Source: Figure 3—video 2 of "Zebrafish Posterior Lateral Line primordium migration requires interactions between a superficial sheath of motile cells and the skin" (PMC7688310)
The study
The authors use live imaging of zebrafish embryos to examine the posterior lateral line primordium, a group of about 100–150 cells that migrates together towards the tail between the overlying skin and the underlying somites. They look at the shape and behaviour of cells at different depths.

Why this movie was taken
To view labelled cells in isolation, donor cells carrying both transgenes were transplanted into a host carrying only the magenta one; the embryo is otherwise untreated. Green is LifeAct, which labels F-actin, under cxcr4b control (on-screen label Lifeact-GFP; the paper says LifeAct-Citrine), so only donor cells are green. Magenta is membrane-targeted Lyn-mScarlet under the cldnb promoter, active in primordium and outer skin (periderm), among other tissues. Single panel: a Z-projection taken adjacent to the skin, Airyscan confocal, processed. The printed clock runs from 0 to 328 s; scale bar 10 µm. Embryo age and orientation are not stated for this movie.

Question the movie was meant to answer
How do the shape and F-actin of a labelled cell next to the skin behave over time?

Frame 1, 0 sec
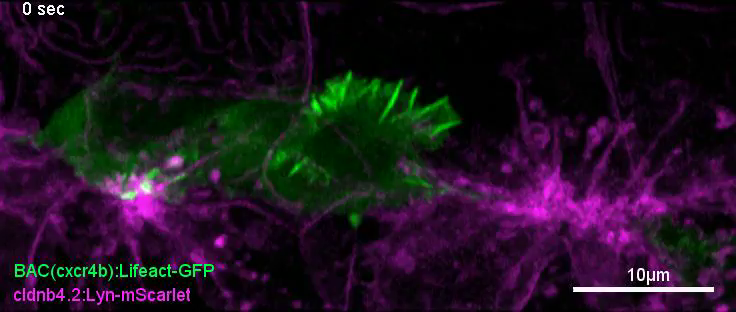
The posterior lateral line primordium migrates as a cohesive group between skin and somites, and the donor cells here let us see what its members do at the skin-facing surface. From other work, the cells follow Cxcl12a using the receptor Cxcr4b (PMC1847803), while trailing cells gather into epithelial rosettes by constricting their apices (PMC10820872). Moving cells typically push out a lamellipodium by polymerising branched actin, with bundled filaments stiffening or spanning it; whether cells beneath the skin crawl this way is what the movie can probe.

At time zero, donor tissue about 30 µm long lies flattened against the skin, and its F-actin is strongly polarised. LifeAct is concentrated in a fan about 10 µm wide, where spikes 2–3 µm long radiate to the free margin, as expected of a spread protrusion with actin bundles. The cell body behind has only dim, diffuse signal around a darker oval, probably the nucleus, plus a few short bundles. Lyn-mScarlet converges on two bright foci with radiating membranes, probably rosette centres. Bright donor F-actin meets one of them, and a dim, tapering F-actin process runs from the fan-bearing cell toward the other, so donor cells may be tied apically to both. The winding membrane ridges nearby are probably periderm microridges, and some lines crossing the donor tissue may be overlying skin borders, so the number of donor cells is uncertain. The fan faces outward, sideways to the line joining the foci, with about half its bright bundles on one shoulder, so it does not by itself give a direction of travel.

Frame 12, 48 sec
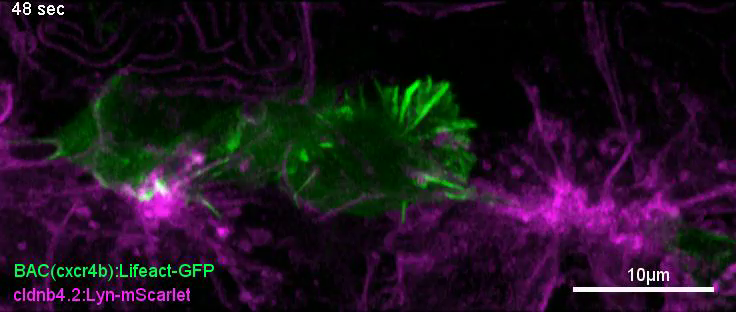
The donor cell behind the fan is advancing with its neighbours, and its skin-facing lamellipodium is being rebuilt toward the front. Over 48 s both rosette-like foci, the donor tissue's rear tip and its front margin each shift about 1 µm in the same direction, while a skin border stays fixed. That is roughly 1.3 µm/min, so the front advances along with the group rather than racing ahead of it.

LifeAct bundles on the fan's rear-facing shoulder gather into a short bright clump by 24–32 s, then largely fade. Meanwhile the front flank spreads about 2 µm into a former notch, and new bundles appear there. This is probably actin disassembly at the rear flank paired with Arp2/3-driven assembly ahead, although retrograde flow cannot be resolved.

One point can now be settled: the curved membrane behind the fan travels with the tissue, so it is probably a border between donor cells, while the diagonal line over the fan stays put like skin.

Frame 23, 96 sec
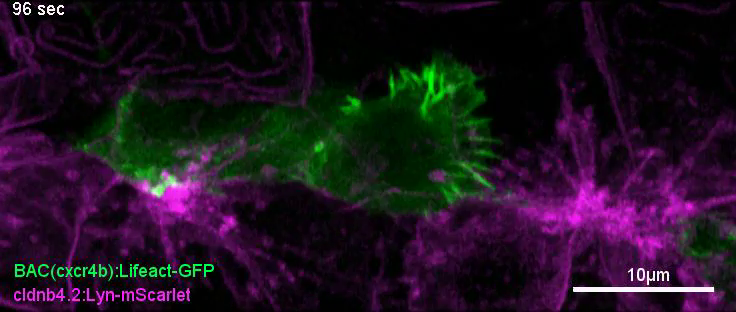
The donor cell keeps crawling with its group while its skin-facing protrusion changes form, from a smooth-edged lamellipodium to a comb of filopodium-like spikes. Until about 72 s, F-actin bundles on the front flank lie largely embedded in a dim, rounded sheet. By 80 s their tips project beyond it, the margin between them is notched, and the serrations persist to 96 s. Probably the bundles kept elongating while the branched network between them disassembled or pulled back, although a very thin web could be too dim to detect.

At the fan's outer shoulder, two long bundles converge at their tips by 80 s, stand more upright at 88 s, and by 96 s form a forked cluster still about 3.5 µm tall. Crosslinking or lateral sweeping could explain this; myosin pull is untested here. The rear-facing shoulder, nearly bare of bundles at 64–88 s, carries a small new tuft by 96 s, so assembly is not confined to the front.

The rear tip, both rosette-like foci and the front advance roughly 1–1.7 µm, so remodelling continues without halting travel. Donor F-actin stays at the trailing focus throughout, supporting an apical anchor there.

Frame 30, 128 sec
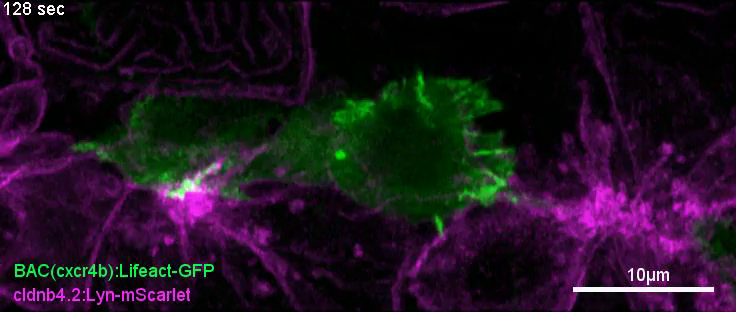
The front donor cell reassembles F-actin at both ends of its margin while still moving with its group. On the rear-facing shoulder, the small tuft grows into a dense patch about 2–3 µm across by 120 s, when close to half of the protrusion's bright F-actin lies on that side, then thins by 128 s. Polarity toward the front is therefore not yet stable; a local burst of assembly or a ruffle would fit.

At the front, the spikes stay deeply notched until 112 s. By 120–128 s a dim F-actin sheet fills several gaps, and LifeAct thickens into a dense patch at the corner facing the leading focus. Branched assembly probably refills the margin between bundles, so sheet and spikes look like alternating states of one protrusion. The tall outer-shoulder bundles shorten, while a lone spike on the opposite flank lengthens from 112 s and persists.

Both foci and the front advance about 1 µm, but the rear tip stays nearly still as the body behind it narrows, suggesting an adhesion not yet released.

At the trailing focus, F-actin extends forward as a streak along donor membrane, consistent with an apical junction, though pulling is untested. A compact F-actin spot near the border between donor cells travels with them and brightens, possibly a contact site or endocytic patch.

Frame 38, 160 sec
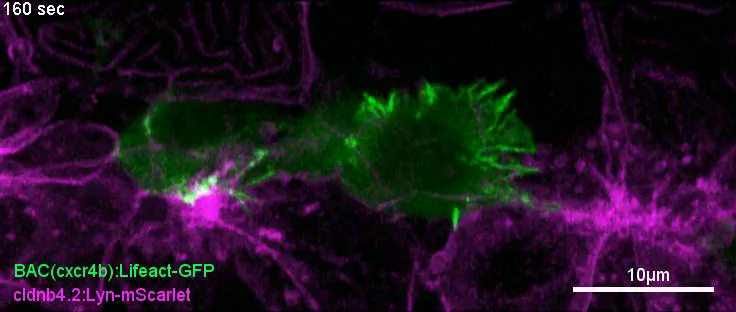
The rear donor cell lets go and retracts, ending the lag noted earlier. Its pointed tail shortens smoothly and moves forward nearly 3 µm, fastest until about 144 s, and leaves a blunt rear edge. Both rosette-like foci advance only about 1–1.2 µm, so this is more than group transport. Adhesion release with actomyosin contraction is likely, but neither is labelled.

In the front cell, F-actin assembly shifts along the margin. The dense patch facing the leading focus breaks up into dim spots by 152–160 s, while the middle of the fan advances about 1.5 µm as a faint web spanned by long bundles. Nearer the outer shoulder, spikes stay separate, so sheet and spikes coexist locally. The rear-facing shoulder flattens by 136–144 s, then sends out new tufts of short spikes by 152–160 s, so protrusion there recurs in pulses even as the cell advances.

Ahead of the trailing focus, several short bundles now splay forward. That weakens my purely junctional reading: the rear donor cell may be extending its own protrusion beneath or beside its neighbour. The border spot stretches into a streak, then dims by 160 s without disappearing, so contact site and endocytic patch both remain possible. The lone flank spike persists, carried along with the tissue.

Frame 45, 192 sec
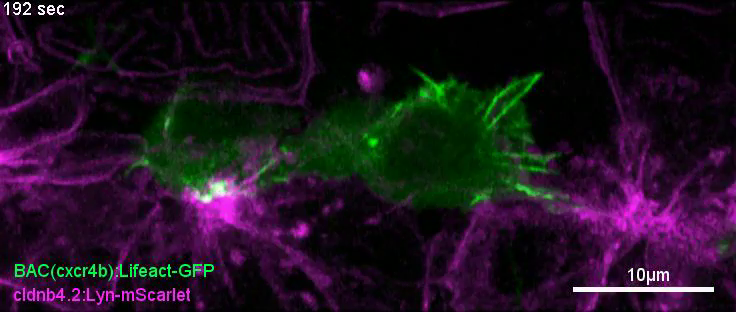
The front donor cell now advances mainly through a few long F-actin bundles instead of a broad, even margin. On its outer shoulder, several short spikes resolve by 176 s into two parallel bundles about 5 µm long, whose tips converge by 192 s. Zippering of neighbouring spikes plus barbed-end polymerisation would fit. Forward spikes also outreach the dim web, and a bundle brightens toward the leading focus, so protrusion is concentrating ahead. Meanwhile, the rear-facing shoulder draws in and many of its bundles flatten along the margin, though one rear-leaning spike stands out at 192 s. The lone flank spike shortens to a bright knob at the cell edge.

The rear donor cell's blunt end advances 1–2 µm, close to the foci's roughly 1–1.3 µm, leaving a small F-actin-rich tip, possibly a retraction fibre. At the trailing focus the forward splay dwindles to a thin streak while the bright F-actin patch persists, favouring a stable apical anchor plus a transient protrusion.

The border spot brightens again by 176 s and moves with the cells, making a contact site likelier than a single endocytic event.

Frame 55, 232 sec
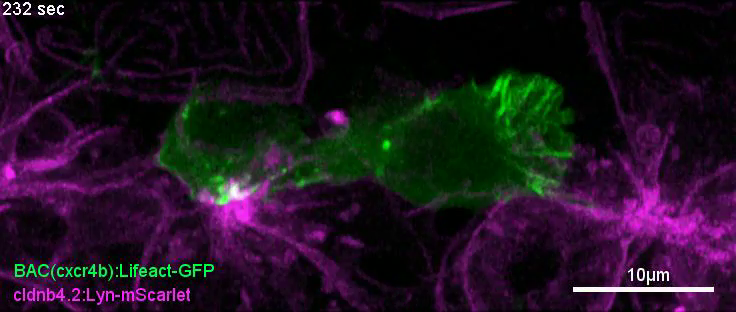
The front donor cell switches back to a broad lamellipodium, and this time the sheet surges ahead of the group. From 200 s a dim F-actin web spreads around the two long outer-shoulder bundles. Those bundles meet at their tips, read as one thick rod by 208–216 s, then shorten into ribs inside a rounded, scalloped fan. The web's edge gains nearly 3 µm in 40 s while the foci move roughly 1 µm. Branched assembly probably outpaced bundle growth and filled the gaps between spikes, so the few-bundle state I took for concentrating protrusion was a brief phase.

F-actin is also lost from the rear-facing shoulder, whose last spikes thin and vanish by about 224–232 s as the fan grows. This fits actin or its activators being reallocated forward, though neither is measured. The bundle reaching toward the leading focus shortens into a compact clump.

A hollow Lyn-mScarlet sphere about 2 µm across, without LifeAct of its own, becomes clear beside the donor cells at 192 s. It then travels rearward and inward, against the group, reaching the donor tissue by 232 s. It is probably a membrane vesicle or cell fragment carried along the cell surface, but its source and depth are unknown.

The rear donor cell's thin F-actin tip is gone by 216 s, consistent with a resorbed retraction fibre. The border spot and trailing anchor travel on with the cells.

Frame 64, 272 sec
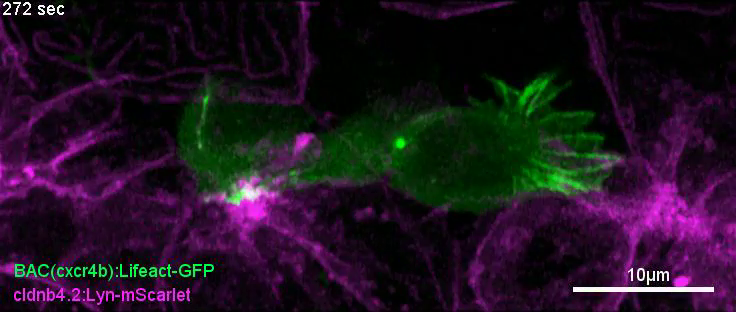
The front donor cell returns from a broad lamellipodium to separate filopodium-like spikes, but it keeps the ground it gained, with protrusion now biased along the flank facing the leading focus. The web's edge becomes serrated by 248 s. Spikes then project beyond it, two of them meeting at a tip about 3 µm ahead of the earlier front, while the foci advance only about 1 µm. Bundle polymerisation probably outlasts branched assembly, leaving the web to withdraw between the spikes. On the outer shoulder, bundles gather into an isolated tuft as a deep notch opens. A rear-leaning spike appears there by 264 s, so F-actin's loss from that shoulder was temporary.

The rear donor cell's pointed corner rounds and advances about 1.5 µm, so retraction continues. Just inside this edge, F-actin sharpens into a streak about 5 µm long, across the direction of travel. It lies along a Lyn-mScarlet line that has crossed this tissue and travelled with it since the start, which favours a border between donor cells or a membrane fold over a newly built contractile cable; myosin is not labelled.

The Lyn-mScarlet sphere stops moving rearward by about 256 s and joins other membrane spots beside the trailing focus, suggesting capture near the rosette centre or simply overlap in projection. The bundles ahead of that focus fade, but its F-actin patch remains, again favouring a stable anchor.

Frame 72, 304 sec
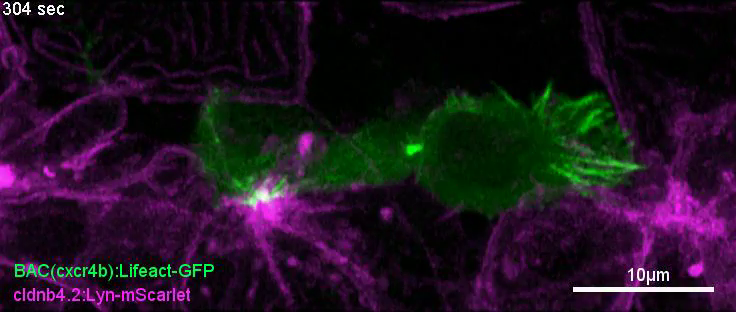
The front donor cell is refilling its spiky margin with lamellipodium, now mostly on the outer front flank. From 280 s a dim F-actin web spreads between the spikes. By 304 s it closes the deep notch and gains roughly 3 µm there, against about 1 µm for the foci. Renewed branched assembly between surviving bundles is likely. Inside the web, some bundles thicken and curve by 296 s, perhaps bending or ruffling. Toward the leading focus, bundles converge into a point that gains about 2 µm and passes the fixed skin border, so sheet and spikes advance together. The outer tuft shrinks, while short F-actin projections appear on the rear-facing shoulder by 296 s, so protrusion is biased forward but not confined there.

The rear donor cell's edge advances about 1 µm, now simply keeping pace with the group, as its transverse streak fades, so that streak is unlikely to be a lasting contractile cable. Short bundles fan out again from the persistent F-actin at the trailing focus, consistent with repeated protrusion near a stable anchor. The border spot lengthens into a short bar but travels with the cells.

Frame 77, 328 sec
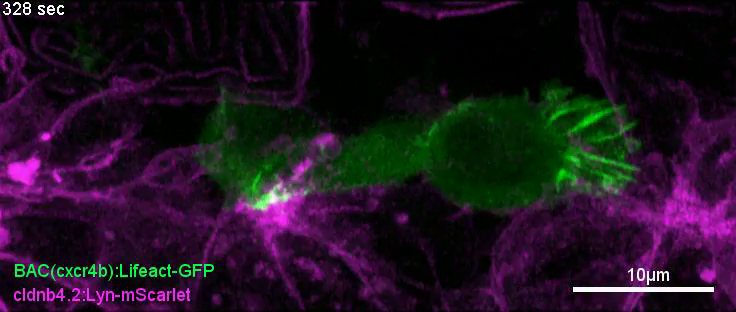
The front donor cell pauses its outermost reach while its body keeps pace with the group. The pointed bundle tip facing the leading focus draws back about 0.5 µm by 312–320 s, while the nucleus-like dark oval moves forward about 0.5 µm, so that part of the protrusion shortens. Inside a dim web, F-actin resolves by 328 s into straight, well-separated bundles, and those on the outer front flank lengthen by about 1 µm. Probably the bundles persist as web growth slows, another turn of the sheet-and-spike cycle. Both foci move about 0.6–0.8 µm in these 24 s, their usual speed, so the pause is in protrusion and not in migration.

The border F-actin bar opens into a forked shape by 320 s, then is almost gone by 328 s. Such abrupt loss weakens my stable contact-site reading; disassembly or a move out of the projected depth would both fit.

At the trailing focus, F-actin persists while the captured Lyn-mScarlet sphere and neighbouring membrane spots line up by 320 s into an oblique band joining the focus. The band could be membrane being gathered toward the rosette centre, a neighbour's protrusion or a fold, because host and donor share this label.

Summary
The lateral line primordium migrates as a cohesive group under stationary skin, and these donor cells crawl at its skin-facing surface with F-actin-rich protrusions. Over 328 s both Lyn-mScarlet foci, probably rosette centres, travel about 9.5 µm (about 1.75 µm/min), while the skin borders stay put. The front donor cell's nucleus-like dark oval travels about 9 µm, so the cell body keeps pace; its protruding margin gains about 12–13 µm because the protrusion turns and lengthens forward.

The protrusion never settles. It begins as an outward fan with spikes, rounds into a smooth-edged lamellipodium by 64–72 s, shows separate spikes by 80–112 s, is partly webbed at 120–160 s, and has a few long bundles by 192 s. A broad sheet surges by 232 s, spikes return by 272 s, web refills by 304 s, and straight bundles remain at 328 s. Alternating dominance of Arp2/3-driven branched assembly and bundle growth is likely but untested here; in purified systems bundles do grow out of branched networks (PMC2538570).

The rear donor cell lags at 128 s, then retracts nearly 3 µm by 160 s, probably by releasing adhesion. Its F-actin at the trailing focus persists throughout, consistent with an apical anchor. A dim F-actin process also tapers from the front cell toward the leading focus until about 240 s.

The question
The front donor cell keeps a flattened, polarised shape next to the skin, with F-actin bundles concentrated in its protrusion and only dim signal in the body. The protrusion changes between sheet and spikes within tens of seconds (72, 96, 232, 272 and 304 s) while the cell advances. The rear cell narrows, retracts its tail (128–160 s) and ends blunt. This supports crawling beneath the skin.

The movie answers the question clearly for F-actin dynamics and only partly for shape. At least two donor cells probably adjoin, and a shared membrane label in a projection obscures their borders and depth. It covers one cluster, and traction on skin is not measured. Frames 8 s apart are too sparse to follow rearward actin flow, which in the companion one-second movie of such protrusions runs at roughly 2–5 µm/min, so web withdrawal may partly reflect flow.

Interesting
1. The front cell's F-actin changes direction repeatedly before settling forward. About half lies on the rear-facing side at 0 s, almost none by 64–88 s, nearly half again at 120 s and over a third at 160 s; from about 216 s it points mostly forward. The cell may be refining its polarity toward the chemokine or its neighbours. The swings are clear, the cause unknown, and one cell cannot show that the final turn is lasting. Test: track protrusion angle in many cells, with and without Cxcl12a or Cxcr4b.

2. A compact F-actin spot near the probable donor–donor border is present from the first 8 s and travels about 8 µm with the cells. It dims at 160 s, brightens by 176 s, forks at 320 s and is almost gone at 328 s. It could be a junctional contact or an endocytic patch. Confidence in its identity is low. Test: co-image E-cadherin and clathrin in full z-stacks.

3. A hollow Lyn-mScarlet sphere about 2 µm across moves about 6 µm rearward and inward, against the group (192–248 s), then stays with the trailing focus and joins a membrane band there by 320 s. It may be a vesicle or cell fragment swept back along the cell surface toward the rosette centre. The movement is clear; source, depth and capture are not. Test: differently coloured donor and host membranes in full z-stacks.

